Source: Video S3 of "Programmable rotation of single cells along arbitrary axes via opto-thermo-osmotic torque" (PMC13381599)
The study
The authors use patterned 660 nm laser light to exert forces and torques on single cells and particles without contact. Samples lie in water with 5% PEG, in a 120 µm-high chamber on glass carrying an albumin-coated gold nano-island film. The film absorbs light and heats locally, driving fluid flow along the surface; PEG is used to hold cells near it. A spatial light modulator sets the light pattern.

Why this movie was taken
To test the method on a second cell type after yeast. It shows an algal cell (Chlorella vulgaris is the alga listed), less elongated than yeast, imaged with a 60x oil objective and a CCD camera. No stain or fluorescent marker is described; the authors use the ellipsoidal body inside the cell, which they call the nucleus, to follow orientation. Illumination starts as a half ring (radius 1.4 µm, laser power 0.69 mW) and is changed to a single Gaussian spot at 24 s. Single panel; no printed clock or scale bar is evident in the two frames checked; frame interval not stated.

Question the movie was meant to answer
How, if at all, do the cell's orientation and motion depend on the light pattern?

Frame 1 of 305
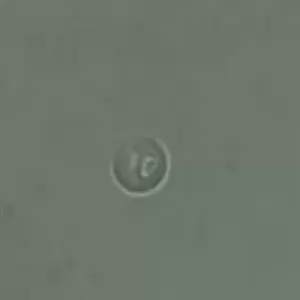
A single *Chlorella* cell sits near the gold film, walled, nearly spherical and, in this genus, without flagella. It cannot swim, so any sustained turning must come from outside, and the rigid wall should make the cell turn as one solid body. Known *Chlorella* anatomy is one cup-shaped chloroplast lining much of the wall, with a starch-sheathed pyrenoid, and a nucleus in the remaining cytoplasm.

The cell's smooth, unbroken round outline suggests an intact cell that is not visibly dividing. Inside, a compact refractile body lies off-centre, close to one side, with a fainter curved boundary beside it that may be the chloroplast edge. The authors call the body the nucleus; without a stain, a pyrenoid with its starch is an equally plausible guess. Either way, its eccentric position breaks the cell's symmetry and reveals orientation that the round outline would hide.

The experiment asks whether an asymmetric half ring of heat drives flow that twists the cell, and whether a symmetric spot removes that torque. PEG probably helps hold the cell near the film. Chlorophyll also absorbs at 660 nm, so some direct heating of the cell is possible. The half ring should be on now, but one frame cannot show rotation; it sets the starting orientation.

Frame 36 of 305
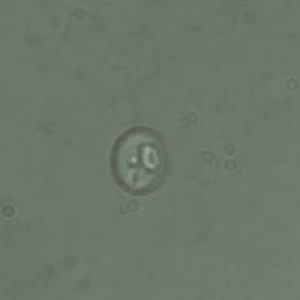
The cell is probably rolling over in place about an axis lying in the plane of the film, rather than spinning like a wheel seen from above. Its outline goes from round to oval, back to round and then oval again, as expected if a rigid, slightly elongated cell is seen alternately end-on and side-on. Frame 1's "nearly spherical" was therefore probably an end-on view.

The inner body supports this. It stays on the same flank while its face, position and sharpness change. Two oval views about 20 frames apart look roughly like mirror images across the roll axis, with the body and a smaller dark inclusion swapping ends, as half a turn would do. The views between them change continuously, so the whole interval probably covers about five-sixths of one turn.

The cell barely travels, so torque acts while it stays held. Under the presumed half ring, lopsided heat-driven flow along the film probably drags harder on part of the underside, with PEG helping confinement. Reorganising organelles would not explain the matching outline changes.

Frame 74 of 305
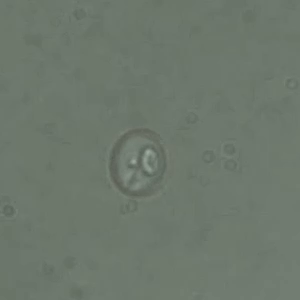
The cell has tumbled end over end through nearly one full turn, ending almost where this interval began. The oval outline, the off-centre inner body, the bright granule beside it and the dark inclusion near one end all return to nearly the same arrangement. In between, the long axis foreshortens, the inner body swings toward one end and changes face, and the outline becomes nearly round before lengthening again. The same view comes back after about 41 frames and the views between follow on smoothly, so no whole turns are hidden.

The return of both outline and contents strongly supports rigid-body rotation over moving organelles. The inner body keeps to one flank, probably near an end of the roll axis, so its path is small.

The cell stays in place, so a torque seems to persist without net transport, as expected if uneven heat-driven flow drags its underside under the presumed half ring. Nearby particles barely move, which suggests a local flow, or that they are stuck to the film.

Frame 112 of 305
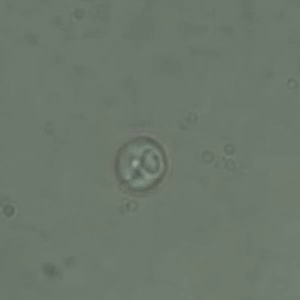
The cell is still being rolled in place, and this interval covers roughly nine-tenths of a turn, ending in a near end-on view. The outline shortens from oval to nearly round, lengthens into a roughly mirror-image oval with the inner body nearer the opposite end, then becomes compact and round again. The inner body shifts toward that end, then swings back. It changes from a bright-rimmed to a dark-rimmed appearance, which fits its being carried to a different height in the focal depth, though a small rise or fall of the whole cell could contribute.

The bright granule and inner body stay neighbours as both change aspect, so the walled cell is still turning as one piece. Matching views come back after 41 to 44 frames, almost the same as in the previous turn, so the rate is nearly steady.

The cell again barely travels. Torque therefore persists while something, perhaps PEG-assisted attraction or converging flow, holds it. This fits continued half-ring heating, but the light pattern itself is not visible.

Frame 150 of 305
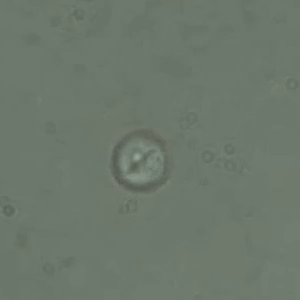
The cell is still being turned in place, through about nine-tenths of a turn. It lengthens into an oval and then stays nearly round while the inner body shows a bright-rimmed face through several successive views. That face fades to an indistinct patch, then returns dark-rimmed beside the bright granule and dark inclusion, much as at the start. The bright-rimmed face lasted about as long in the two earlier turns, as it would for a body near an end of the roll axis, so it need not mean a slow phase.

The repeat is less exact than before. Midway through, the inner body stands more upright than at the same stage of the last turn, and the granule moves away from it instead of lying beside it. A single fixed roll axis is therefore too simple: some wobble is likely, perhaps because hydrodynamic drag changes as an imperfect ellipsoid presents different faces to the film. The outline ends broader and darker-edged than in the similar starting view, which fits a small change in tilt or height better than growth.

The cell's centre barely moves, so confinement outlasts these changes in orientation. Nothing here clearly marks the switch to the Gaussian spot, since rotation evidently continues.

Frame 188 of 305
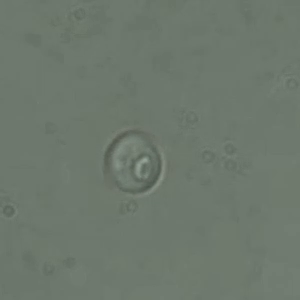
The cell is still being rolled in place, probably through about four-fifths of a turn. It passes through an oval view, becomes nearly round, then lengthens into an oval leaning the opposite way, as a tumbling ellipsoid should. The bright granule and dark inclusion sweep across the cell and fade as the inner body develops a sharp, bright-rimmed face, so the contents are still carried round together.

The inner body again keeps to one flank, supporting a roll axis that ends near it. Views seen in the previous turn now come back after about 45 to 48 frames, against about 41 at first, so the roll has slowed by roughly a tenth. A slightly different tilt or distance from the film would change the drag enough to do this; drying, heating or adhesion changes are not reported by anything here.

The cell rocks sideways by only a small fraction of its width, probably because its ellipsoidal shape changes its fit and drag near the film. Torque and confinement persist, with no clear sign of the switch to the Gaussian spot.

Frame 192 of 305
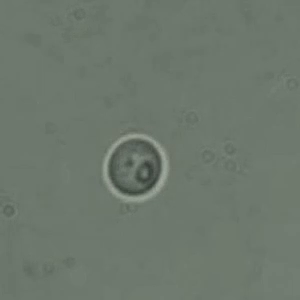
The cell has probably shifted abruptly in height, its clearest departure so far from steady rolling in place. Over a few frames a bright halo closes around its whole outline, its interior darkens, and the inner body changes from a bright-rimmed face to a dark ring with a bright centre. The neighbouring particles keep their focus, so the cell itself moved through the focal depth; without a focus calibration, up and down cannot be told apart.

The oval also becomes nearly round, which suggests that the long axis has tipped toward the viewing direction, although defocus could exaggerate this. The inner body stays on its usual flank and the dark inclusion sharpens beside it, so little of this needs to be rolling.

This may be the response to the half ring giving way to the Gaussian spot, whose different flow would change both the pull toward the film and the place where the cell is held. A round spot need not end rotation: in related work a single heating beam beside a microsphere or cell rolls it about an axis parallel to the film, because the drag does not act through its centre (PMC9882580). Whether rolling has stopped is not yet clear, and the light pattern remains invisible.

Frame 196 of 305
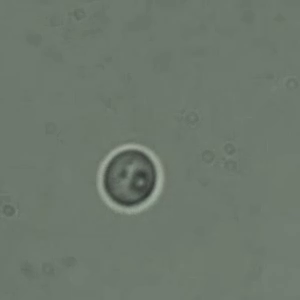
The cell has stopped rolling, at least for now, and has begun to travel, reversing its earlier behaviour of turning without transport. Over these few frames it moves steadily in one direction by roughly a fifth of its diameter, while neighbouring particles stay put, so this is not stage drift. The dark inclusion and inner body keep almost the same arrangement and are carried along with the wall, so torque has become weak or absent.

The halo widens slightly and the inner body's bright centre shrinks to a spot. With the outline nearly constant, this fits a further small change in height better than rotation, continuing the shift seen at frame 192.

This supports a change in the light pattern around then. A Gaussian spot centred elsewhere than the half ring's holding point could draw the cell toward a new equilibrium through more symmetric, converging flow. Alternatively, the cell may be drifting after its hold loosened; whether it settles at a fixed position would help distinguish these.

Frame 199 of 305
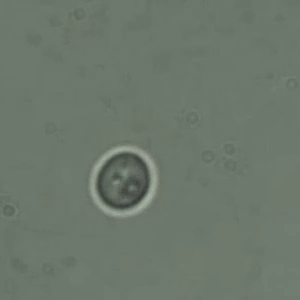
The cell is still being carried sideways without resuming its roll. It advances about another eighth of its diameter on a path that bends by about 40° from the previous one, each step a little shorter than the last, so it may be slowing; a few steps are too little to show that it is settling. Most neighbouring particles stay fixed, so the cell itself is moving.

Its contents travel with the wall, and the inner body and dark inclusion keep their sides while turning clockwise together by perhaps 15°. The inner body's dark surround does break up, its bright centre moves slightly inward, and a bright point appears beside the inclusion. The outline becomes only marginally more oval. This suggests a small tilt, a further change in height, or both, so frame 196's near-fixed orientation may hide some residual turning, though far less than a full tumble.

Translation with little torque fits a change to the Gaussian spot, whose converging flow could be drawing the cell toward a new centre. Release and drift remain possible until it clearly stops.

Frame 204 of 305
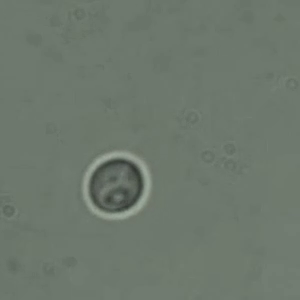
The cell is turning again, now partly about the viewing axis, like a wheel seen from above. The inner body moves clockwise around the cell centre, the dark inclusion opposite it moves the same way by a smaller angle, and the oval's long axis leans over in that sense too. A turn of roughly 30–60° fits a rigid walled cell better than drifting organelles. The unequal angles, the inner body's shift toward the wall, its returning dark rim and the rounder outline suggest tilting as well.

The cell also moves on by about an eighth to a sixth of its diameter, in an uneven way: it steps, nearly pauses, then steps again in a more turned direction. It has therefore not settled.

Frame 196's "weak or absent" torque looks premature. If the light is now a Gaussian spot, an off-centre cell would still meet uneven flow, and film drag could turn it as it travels. This could be a passing reorientation or the start of a new rotation; continued turning in this sense would support the latter.

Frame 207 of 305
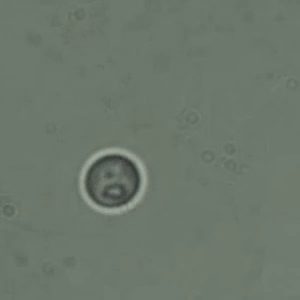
The cell has left its earlier line of travel, and its wheel-like turn has nearly stopped. From frame 204 it moves by about a tenth of its diameter, still drifting away from the place where it rolled but partly undoing its last step. A cell being drawn to a new holding point could overshoot and come back in this way, though so short a path does not prove it. The inner body and dark inclusion keep almost the same bearings from the cell centre, so the turn at frame 204 now looks more like a passing reorientation than the start of steady rotation.

The cell probably still tilts slightly: its outline becomes rounder, and the inner body draws in from the wall while its dark rim closes into a complete oval ring. A small height change could contribute to this.

One defocused particle also drifts, roughly toward the cell's side of the field, while others stay fixed. Converging flow toward a Gaussian spot could move both, but Brownian motion could explain a single particle. Pulling with little torque remains the simplest reading; arrest at a fixed point would support it.

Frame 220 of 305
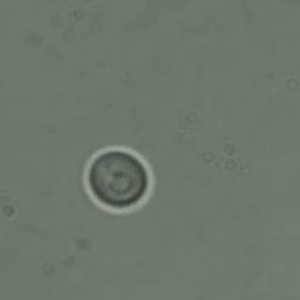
The cell is tilting out of the focal plane while its sideways travel ends, so it is still reorienting. For roughly the first half of the interval it almost stays in place. It then moves by about a tenth of its diameter back toward the place where it rolled, so it is no longer being carried steadily away and may be wavering about a new holding point.

The inner body changes from a flattened, bright-centred oval by the wall into a faint, rounder ring nearer the cell centre, and the dark inclusion and inner body draw together. Meanwhile the outline goes from round to a leaning oval. These coordinated changes fit a rigid cell turning its inner-body flank toward or away from the viewer, though a height change may contribute to the fading. Frame 207's "little torque" now looks too strong.

The loose particle moves more than a cell diameter, first toward the cell and then past it, coming in and out of focus. This favours flow over Brownian motion alone, but its curved path does not establish a convergence point. Gaussian-spot flow could be both holding and realigning the cell; a stable, near-central inner body would support a new preferred orientation.

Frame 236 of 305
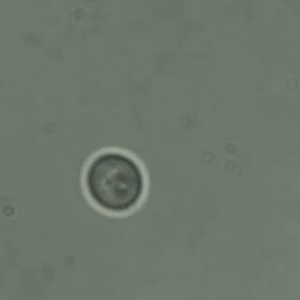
The cell has stopped travelling but keeps turning about an axis oblique to the film. Its centre only wavers, ending less than a tenth of a diameter away. The inner body moves from near the cell centre toward the wall, narrowing into a bright-centred oval, while the dark inclusion shifts to the opposite side. The line joining them swings anticlockwise by roughly a right angle, yet the long axis of the outline leans about 35° the other way. A wheel-like turn would carry both in the same sense, so the cell has mainly tumbled, bringing another part of its surface into view. This arrangement nearly holds, then the inner body breaks into a patch nearer the centre as the outline rounds, as it would if carried on across the cell.

The central position at frame 220 was therefore not a stable preferred orientation. Arrest supports capture at a new holding point, presumably the Gaussian spot, with torque still acting. The slow change in the middle of the interval leaves open whether the torque is steady; uneven flow over the cell's imperfect shape could make it hesitate.

The loose particle moves away from the cell, so simple inward flow is not demonstrated.

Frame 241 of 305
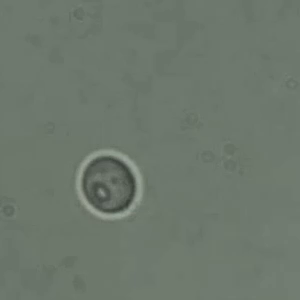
The cell is tumbling faster, mainly out of the focal plane, so the brief hesitation has ended. The inner body passes close by the cell centre from one side to the opposite flank, while the small dark inclusion passes around the other side. The line joining them appears to swing clockwise by about a third of a turn, but the long axis of the outline never strays more than about 20° from its starting direction. A wheel-like turn would have carried the long axis round too, so the contents are probably being carried over the near or far face of a cell rolling about an axis close to the film plane.

The inner body also goes from an indistinct patch to a sharp, bright-centred oval near the wall as the outline lengthens slightly, which fits its being carried from the face to the flank. Body and inclusion move in step, so the walled cell still turns as one piece.

If frame 192 marks the 24 s switch, this took well under a second, probably too fast and consistent for Brownian rotation of a cell several micrometres wide. Flow-driven torque is likelier. The cell also shifts by about an eighth of its diameter, so any hold is loose.

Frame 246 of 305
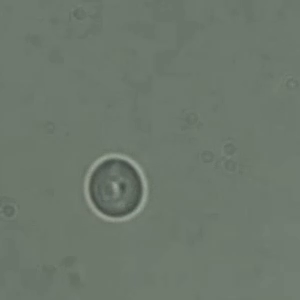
The cell keeps tumbling out of the focal plane and returns close to the place it held before its last shift. The inner body holds its place by the wall at first, then its sharp dark ring opens into a crescent and dissolves into a faint patch. A bright streak appears near the cell centre, with the dark inclusion close beside it. The streak may be the inner body seen from another face or a separate granule. The outline stays oval and its long axis leans only about 15° further clockwise, so the flank carrying the inner body has probably turned toward or away from the viewer.

The halo also thins and the interior brightens while most fixed particles look similar. The cell has therefore probably changed height too, partly undoing the shift at frame 192, and some fading may be defocus. An imperfect ellipsoid rolling against the film would be expected to bob in this way.

The cell moves sideways by about an eighth of its diameter, nearly reversing its previous shift. It ends within about a tenth of a diameter of its frame 236 position. This looks like a wobble about a holding point rather than renewed travel, so capture there still fits.

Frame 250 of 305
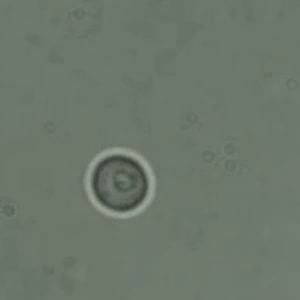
The cell tips further toward an end-on view, then changes height again, so the Gaussian spot, if that is what is on, still holds neither its orientation nor its level. Tilt comes first: the oval shortens toward round, and the bright streak breaks up into a pale ring around the dark inclusion. The halo then thickens and the interior darkens, while most fixed particles keep their focus. The height change suggested at frame 246 was therefore brief.

In the last step a dark ring with a bright centre appears just off the cell centre. It is probably the inner body turning back into view, as at frame 220, but defocus can reverse the contrast of a small inclusion, so the identity and angle are uncertain.

The cell also shifts by about a tenth of its diameter in small, uneven steps. Tilt, height and position are probably coupled: as the imperfect ellipsoid lifts or tips, its drag near the film changes, and flow moves it again. If the ring is the inner body, it has been carried away from one flank, out of clear view and back on the other side since frame 241, as a continuing tumble would do.

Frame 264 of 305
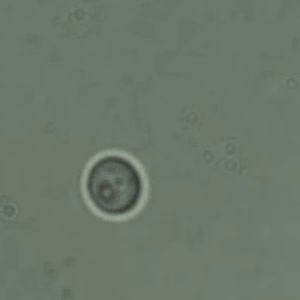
The cell tumbles on, through roughly half to three quarters of a turn in this interval, and its tumbling now repeats. The ring at frame 250 moves from near the cell centre to the wall and flattens into a bright-centred oval as the outline lengthens, which supports identifying it as the inner body. It then fades to a patch. A dark ring with a small bright centre next appears centrally in a nearly round outline, and reaches the opposite flank as the outline lengthens in a new direction. If this is the same body, it crossed at another focal depth; a separate granule remains possible.

The final arrangement of wall, inner body and dark inclusion closely matches that at frame 241, so the cell has come full circle in about 24 frames. Before frame 192 a turn took more than 40 frames, so it now turns nearly twice as fast.

Before frame 192 the inner body kept to one flank, near the roll axis. Now it sweeps across the cell, so the axis has changed. The cell also wanders away, back and aside, ending about a tenth of its diameter from its start. Under the presumed Gaussian spot, torque evidently persists about a new axis; a tighter hot spot beside the cell, with steeper flow on one side, could explain both changes.

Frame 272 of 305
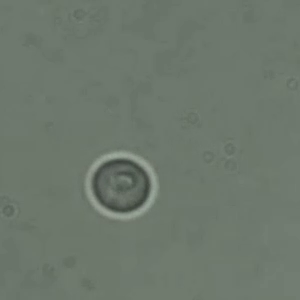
The cell keeps tumbling out of the focal plane, probably through about two fifths of a turn, so the torque has not died away. The inner body first sharpens into a dark oval ring with a bright centre, then opens and dissolves into a broad pale patch as the outline rounds toward an end-on view. The outline then lengthens again along a direction about 55° from its former long axis, while a bright crescent under a dark arc appears on the far side of the cell centre. This is probably another face of the inner body, because nearly the same view followed the same blurred phase just after frame 250, about 20 frames earlier.

That recurrence supports a repeating tumble about an axis tilted to the film, in which the long axis foreshortens and reappears leaning another way. The cell also drifts sideways by about an eighth of its diameter, again staying near the place it has held since about frame 207. If the Gaussian spot is on, it holds the cell but not its orientation; off-centre flow and changing film drag remain plausible causes.

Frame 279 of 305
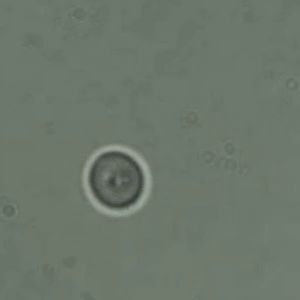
The cell is still tumbling about an oblique axis, and this stage too has been seen before. Its long axis swings clockwise by roughly 50° and the crescent from frame 272 closes into a dark ring with a bright centre near the wall, which supports its identification as the inner body. The ring and the dark inclusion then move toward each other, and the ring dissolves as the inclusion and a bright streak come together near the cell centre. The halo changes little, so tilt explains this better than a height change.

The same order, from crescent to ring by the wall to a patch at the centre, ran between frames 252 and 261. The cell reaches the same end view about 18 frames later. Turning is therefore repetitive rather than irregular, although its pace varies from pass to pass.

After a slight reversal, the cell drifts by about an eighth of its diameter, without leaving the neighbourhood of its holding point. If the Gaussian spot is on, it fixes position loosely and orientation not at all, probably because the cell sits off the centre of the heating and keeps meeting uneven flow and film drag.

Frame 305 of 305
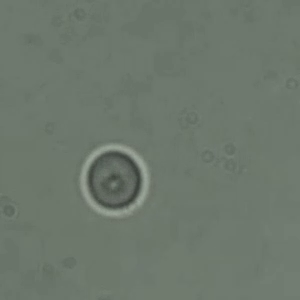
The cell completes slightly more than one tumble about an oblique axis, and the turning is now clearly repetitive. The inner body appears as a ring on one flank, blurs to a patch as the outline rounds, and returns as a bright crescent under a dark arc. It sharpens into an oval ring by the opposite wall, closes up beside the dark inclusion, and ends as a ring just off centre. Nearly identical views recur every 19 to 24 frames since about frame 238, so roughly three turns have now been completed since then. Each turn takes about half as long as before frame 192.

The cell makes a small excursion of about a tenth of its diameter and ends near its start. Its sideways wobble is small throughout these turns, so loose confinement with a sustained torque fits best.

If frame 192 marks the switch, the Gaussian spot changed the axis and rate of rotation rather than abolishing it. A cell held beside a single hot spot would still be dragged harder on one side, and a more concentrated spot would give steeper flow; both are guesses, and with no visible light pattern the link remains an inference.

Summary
Light absorbed by the gold film should heat it locally and drive flow along its surface. This flow drags a walled, flagella-less *Chlorella* cell, while PEG probably helps keep it near the film. The cell turns as one piece, so its off-centre inner body reveals orientation.

Through about frame 188, the cell rolls in place about an axis mostly in the film plane, with the inner body on one flank near an end of that axis. One turn takes about 41 frames at first and 45–48 later, so it makes a little over four turns. At frames 188–192 a halo closes around the cell, probably a height change. Rolling pauses, and by frame 207 the cell has moved about half a diameter. It then stays within about a seventh of a diameter of this new place. It reorients slowly at first, then from about frame 236 tumbles repeatedly about a new, oblique axis, with the inner body sweeping across the cell. One turn now takes only 19–24 frames.

If frame 192 is the 24 s switch, the rate is about 8 frames per second. Turns then take about 5–6 s before the switch and 2.5–3 s afterwards, travel takes about 2 s, and the movie lasts about 38 s. These times rest on that assumption.

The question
The movie shows that the cell's axis of rotation, turning rate, height and position all change together, abruptly, near the presumed switch. Under the presumed half ring it rolls steadily with little travel. Under the presumed Gaussian spot it settles at a new place, then rotates about a different axis at roughly twice the rate. The Gaussian spot therefore probably redirects the rotation rather than stopping it or fixing an orientation. Published work agrees that one heating beam can suffice: a single spot beside a microsphere or cell rolls it about an axis parallel to the film (PMC9882580).

Two companion movies support a dependence on the light and the film. In Video S2 a yeast cell, apparently on the same patch of film, shifts to and fro between two places separated in a similar direction. At one it tumbles end over end; at the other its long axis stays in view while its contents keep changing, probably as it spins about that axis. In Video S4, on bare glass, half-ring light tips a yeast cell upright, but it then shows no sustained turning.

The pattern, clock and a light-off period are not shown here. One alga and one transition cannot separate the effect of the pattern from altered position, height or adhesion. If the true frame rate were 10 per second, 24 s would fall near frame 240, when the fast tumbling begins; the abrupt change at frames 188–192 makes this less likely.

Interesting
1. The inner body may be a pyrenoid. It is refractile, sharp-edged, oval and off-centre, with a long side about a third of the cell's width. A *C. vulgaris* strain with cells 3.4–6.0 µm wide has one pyrenoid of 1.6–1.8 µm, usually sheathed by two starch plates (PMC4104639), which fits as well as a nucleus. Confidence is low. A DNA dye, iodine staining for starch and chlorophyll autofluorescence on the same cell would decide.

2. The cell may contribute to its own torque. An off-centre chloroplast absorbing 660 nm light could heat one side, or dense starch could weight it. This is not needed, since published optothermal methods roll even uniform spheres, and the yeast on bare glass does not keep turning. Confidence is low. Tests include the alga on bare glass, pale low-chlorophyll mutants, starch-depleted cells and a wavelength chlorophyll absorbs poorly.

3. The contents stay in register through many turns. Nearly identical internal views return turn after turn, so heating and rotation cause no obvious internal rearrangement. I am moderately confident of this, but it does not show health. Chlorophyll fluorescence (Fv/Fm), a viability dye and later division, compared with unlit cells, would test for damage.

